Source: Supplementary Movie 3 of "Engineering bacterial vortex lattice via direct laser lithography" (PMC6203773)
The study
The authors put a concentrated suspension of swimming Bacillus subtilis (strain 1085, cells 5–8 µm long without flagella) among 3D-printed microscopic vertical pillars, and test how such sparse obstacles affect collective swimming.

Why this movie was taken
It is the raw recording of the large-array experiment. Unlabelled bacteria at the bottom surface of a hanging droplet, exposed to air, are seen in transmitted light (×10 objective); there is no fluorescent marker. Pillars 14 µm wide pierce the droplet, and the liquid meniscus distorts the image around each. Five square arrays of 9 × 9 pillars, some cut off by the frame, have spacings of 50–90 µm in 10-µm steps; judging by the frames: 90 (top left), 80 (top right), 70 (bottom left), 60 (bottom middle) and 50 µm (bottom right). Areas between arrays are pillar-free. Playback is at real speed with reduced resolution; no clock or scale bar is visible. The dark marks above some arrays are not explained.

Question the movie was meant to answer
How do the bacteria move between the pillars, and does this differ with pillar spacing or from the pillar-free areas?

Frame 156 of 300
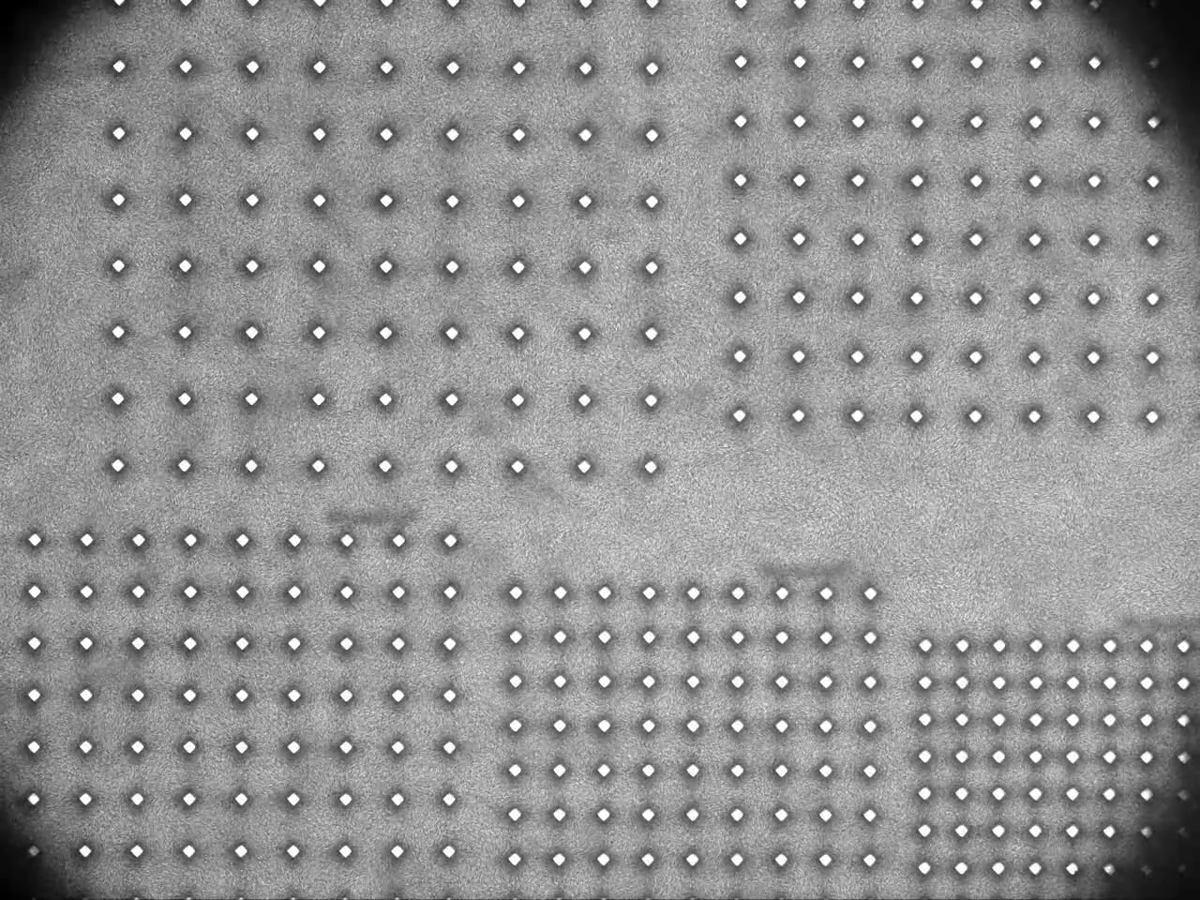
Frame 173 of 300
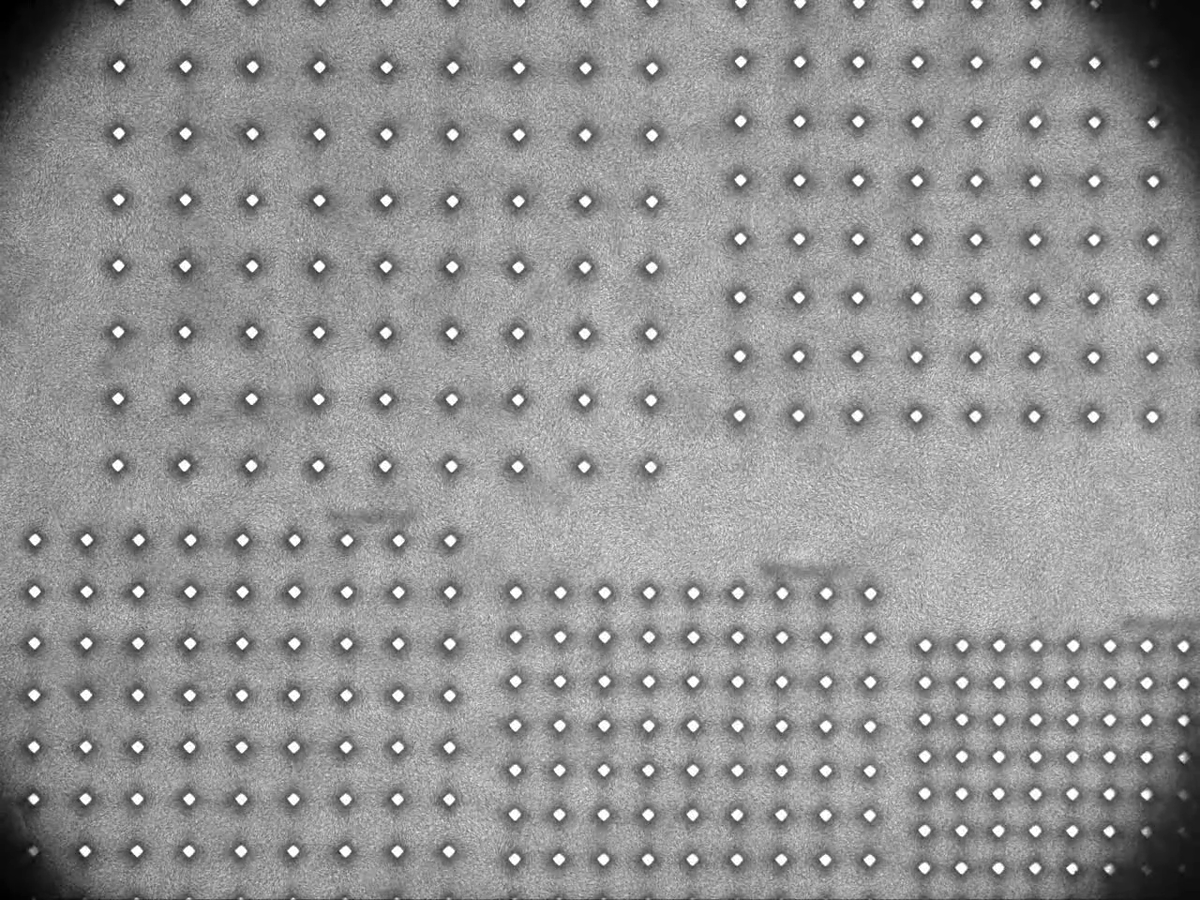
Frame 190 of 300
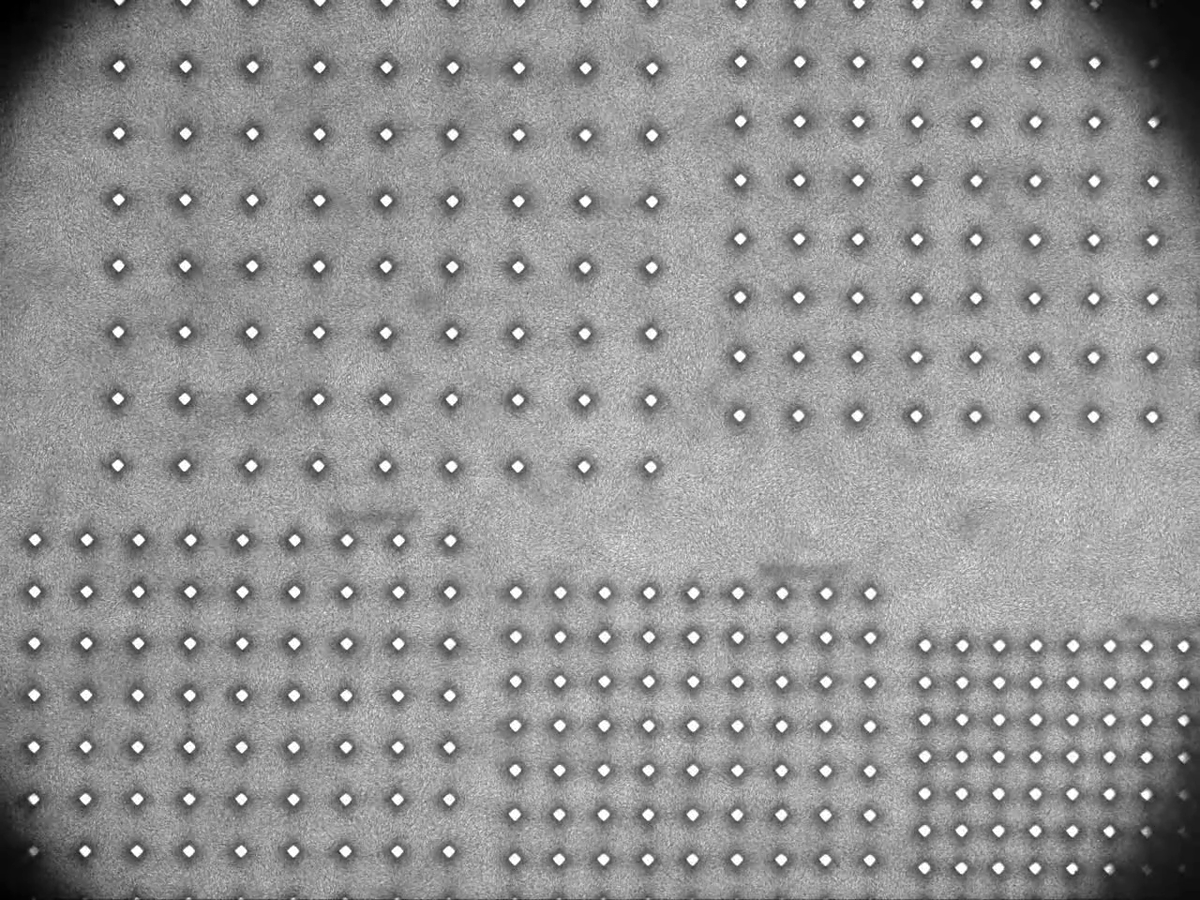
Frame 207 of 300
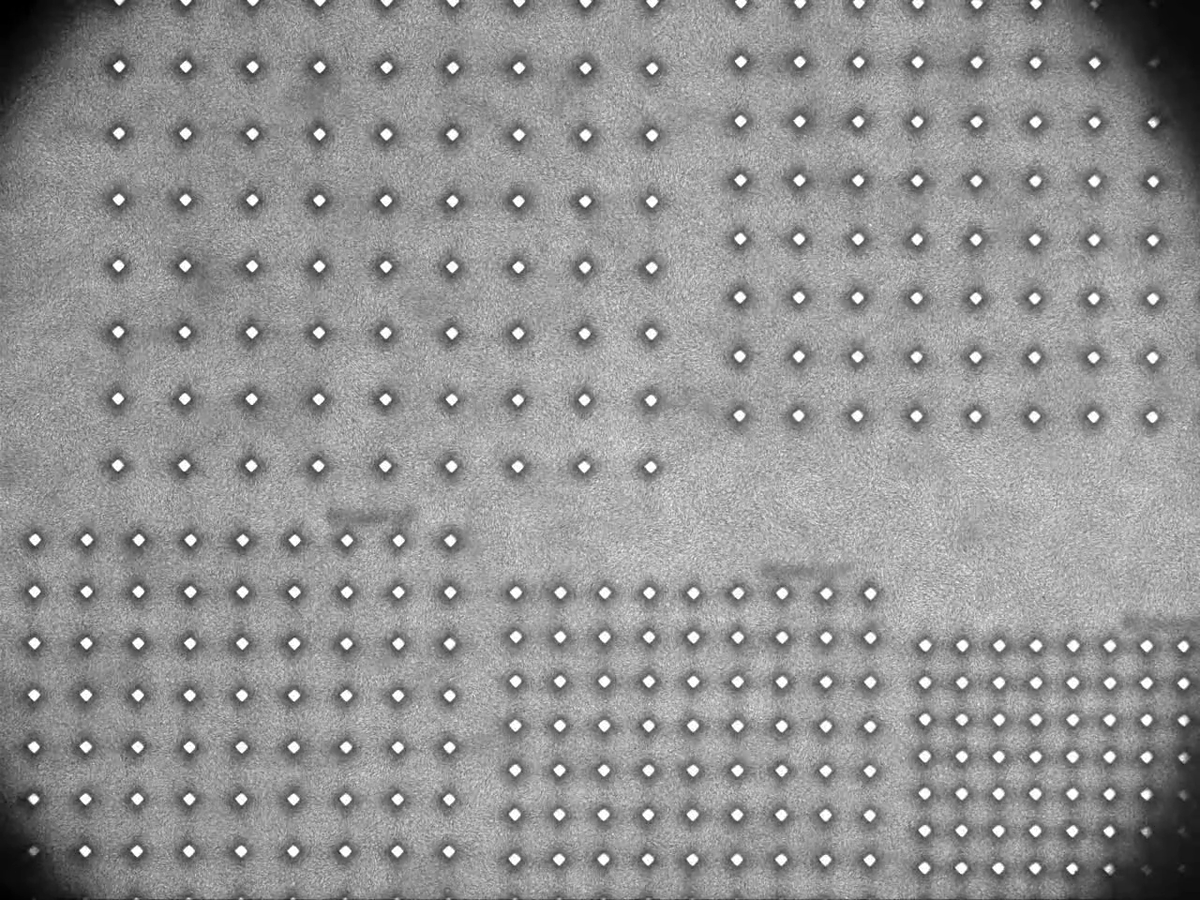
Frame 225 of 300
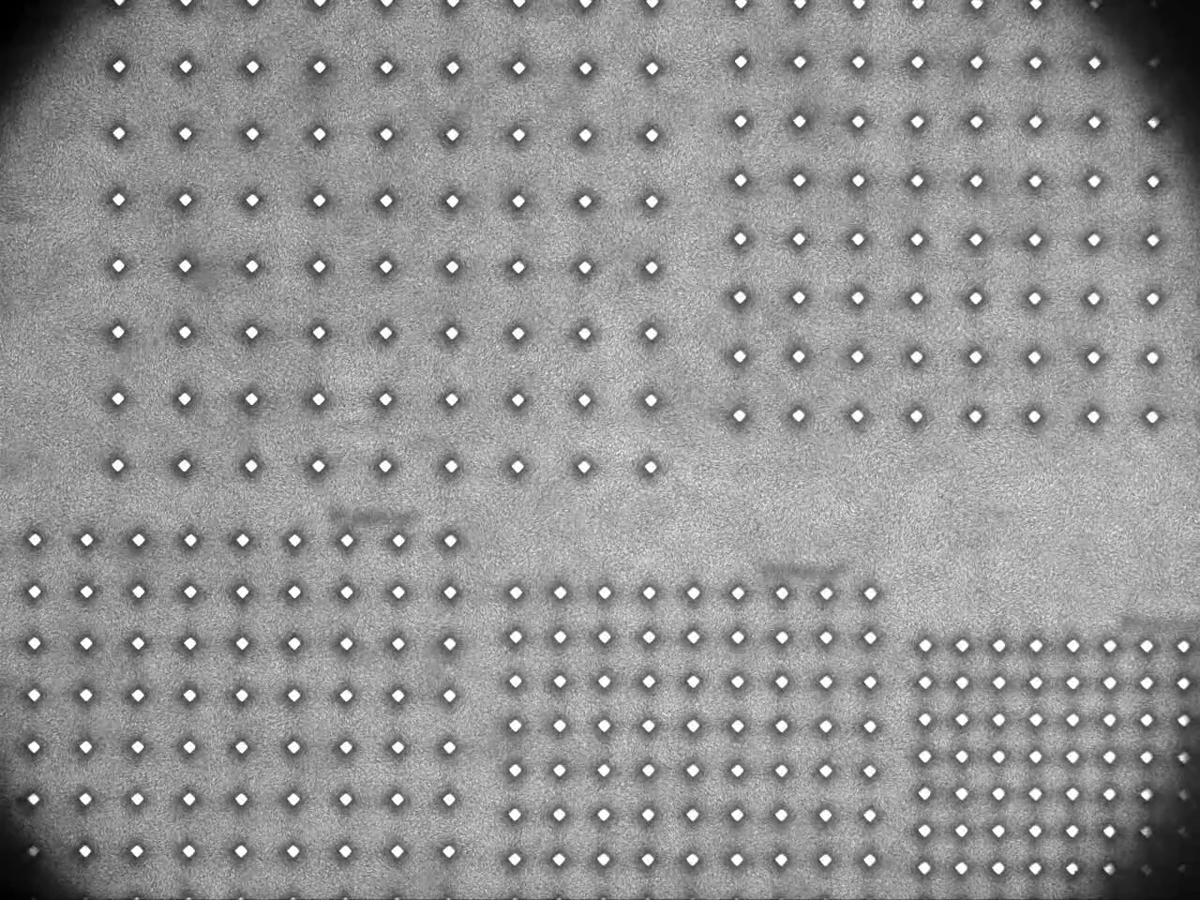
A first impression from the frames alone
Counter-rotating pattern breaks at the array border, spreads one row inward, then repairs to completeness. Seen by following the grain (notes): the 70 µm array goes from one off-pattern space to five of 48 in frames 156-173, all in the two rows nearest the open strip. It then recovers to three, then one, and every visible pair counter-rotates in 225-243. Earlier exceptions also lay mostly in outer rows or columns. Inference: open turbulence may reverse border whirls, while interior whirls push them back into the alternating state, a self-repairing pattern with a measurable penetration depth. This is one episode, and weaker border whirls could also flip by chance.

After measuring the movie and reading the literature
Bacterial whirls misbehave at the array edge
Whirls of swimming bacteria at the edge of a pillar grid briefly turn the wrong way, often together with a neighbour, and then recover, but these slips show no tendency to travel inward, and the paper already describes the weak edge.

Bacteria between the pillars turn as a chequerboard of opposite whirls. The first reader saw this fail at the border of the 70-um array and recover. That is real. I measured each space's turning and checked it against the authors' coloured overlay of the same recording; about 97.7% of signs agree. Five of 48 spaces turn wrongly at frames 157-169, all in the two outer rows, and none at 198-207. The count was already five at 137-145, and a third-row space was briefly wrong at 173-181.

Over 61 s the episode is a tail of ordinary behaviour: on average 1.3 of 48 are wrong, 28% of samples are perfect, 2% have five or more. Wrong turning falls from 6.3% at the border to 1.0%, 0.4% and 0.13% further in. Six of seven arrays show an edge excess.

The claim of inward spread came out against. Border-first versus inner-first onsets are 16/13, 44/44, 39/48, 120/95, 205/209, 34/32 and 14/24; none of 7 arrays shows a significant order. At 70 um only 1 of 11 third-layer onsets followed a wrong outer neighbour. Strip flow predicted edge spin no better than spaces four columns away, though 9 s gives little power. A walled edge could not be tested.

What survives is local clustering. Within the same space and 5-s block, second-layer flips beside a wrong nearest neighbour exceed expectation in 7 of 7 arrays (for example 13 vs 7.4 at 70 um), by 1.1 to 1.8-fold, and vanish at three spacings. Against a pure coupling reading, diagonal neighbours also show excess in 2 of 7, so a shared local flow is possible. Repair is not faster inward in every array. At equal strength, weak border and second-layer whirls flip alike (122/230, 68/119); deeper weak whirls flipped less, on few samples.

My account, partly inferred, is that edge whirls lack partners and are weak, flip more easily, and are returned by correct neighbours. Cause is untested.

The paper already says edge whirls are less stable, that 70-um spins flip only near the border, and that defects do not penetrate. It shows a brief corner flip, plots lifetime by neighbour number and notes defects at the perimeter. The remainder, neighbour-associated flips without inward order, is a modest refinement that its model would lead one to expect.

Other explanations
1) Disorder travels inward from the border (first reader). For: in the episode (0,1) was wrong before (1,1) and (1,0); 15 of 24 second-layer onsets had a wrong outer neighbour in the previous 1 s, against 4.8 by a loose time-shift null. Against: 14 of 24 had one in the following 1 s; border-first vs inner-first 16/13, 44/44, 39/48, 120/95, 205/209, 34/32, 14/24, none significant; 1 of 11 third-layer onsets at 70 um. As a systematic effect about 0.04.
2) Jets in the open strip reverse edge whirls. For: plausible, and the authors name the turbulent bath. Against: along-edge flow correlates with edge spin at about -0.11, the same as for spaces four columns away. One component, 9 s: low power. About 0.3 as a contributor, untested in Movies 9-10.
3) One local flow fluctuation flips two adjoining spaces, without coupling. For: diagonal excess in 2 of 7 arrays. Against: nearest-neighbour excess in 7 of 7, none at three spacings, which limits its range but does not exclude it. About 0.2.
4) Weak whirls cross zero by chance or measurement noise. For: flips concentrate in weak samples in both outer layers. Against: two independent PIV analyses agree and flips cluster. About 0.15 for this episode.
5) Early transient: four of five episodes lie in the first 5.2 s. One run, not testable. About 0.2 as a contributor.

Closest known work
Nearest: PMC6203773 (source, opened by passages). Same: weak edge, brief wrong turning, protected bulk, persistence rising with neighbour number. Left over: association of flips with a neighbour that is already wrong, and absence of inward order. PMC11929451 (opened by passages): periodic reversals of single vortices in isolated wells; coupling of wells only proposed. Search abstracts only, not opened: PMC8463610 (melting of simulated active vortex crystals), PMC4742889 (flow-vortex lattices in simulation), PMC11343025 (antiferromagnetic vortex lattice of light). Reinken 2020 and Wioland 2016 (PMC4869837) seen only in a reference list, not opened.

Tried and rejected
Strip-flow lag: no signal above far-column control, low power. Lagged row-to-row spin correlation: row 0 to row 1 reaches 0.23 at +40 frames but the far-column control reaches 0.17. Time-shift null overstated clustering; replaced by within-space, 5-s-block expectation. A walled-edge comparison is not testable: the printed walls in Movie 9 stand apart from the arrays. Deeper layers have too few weak samples for a firm strength control. The strip above the 70-um array is only about 73 px (roughly 100 um) between arrays. Row 7 dropped and row 8 cut off; left column partly vignetted. z values treat onsets as independent within blocks, so they are approximate. The 6x6 of Movie 10 is disordered (mean pattern agreement from 0.78 to -0.06), so 'wrong' is poorly defined there.

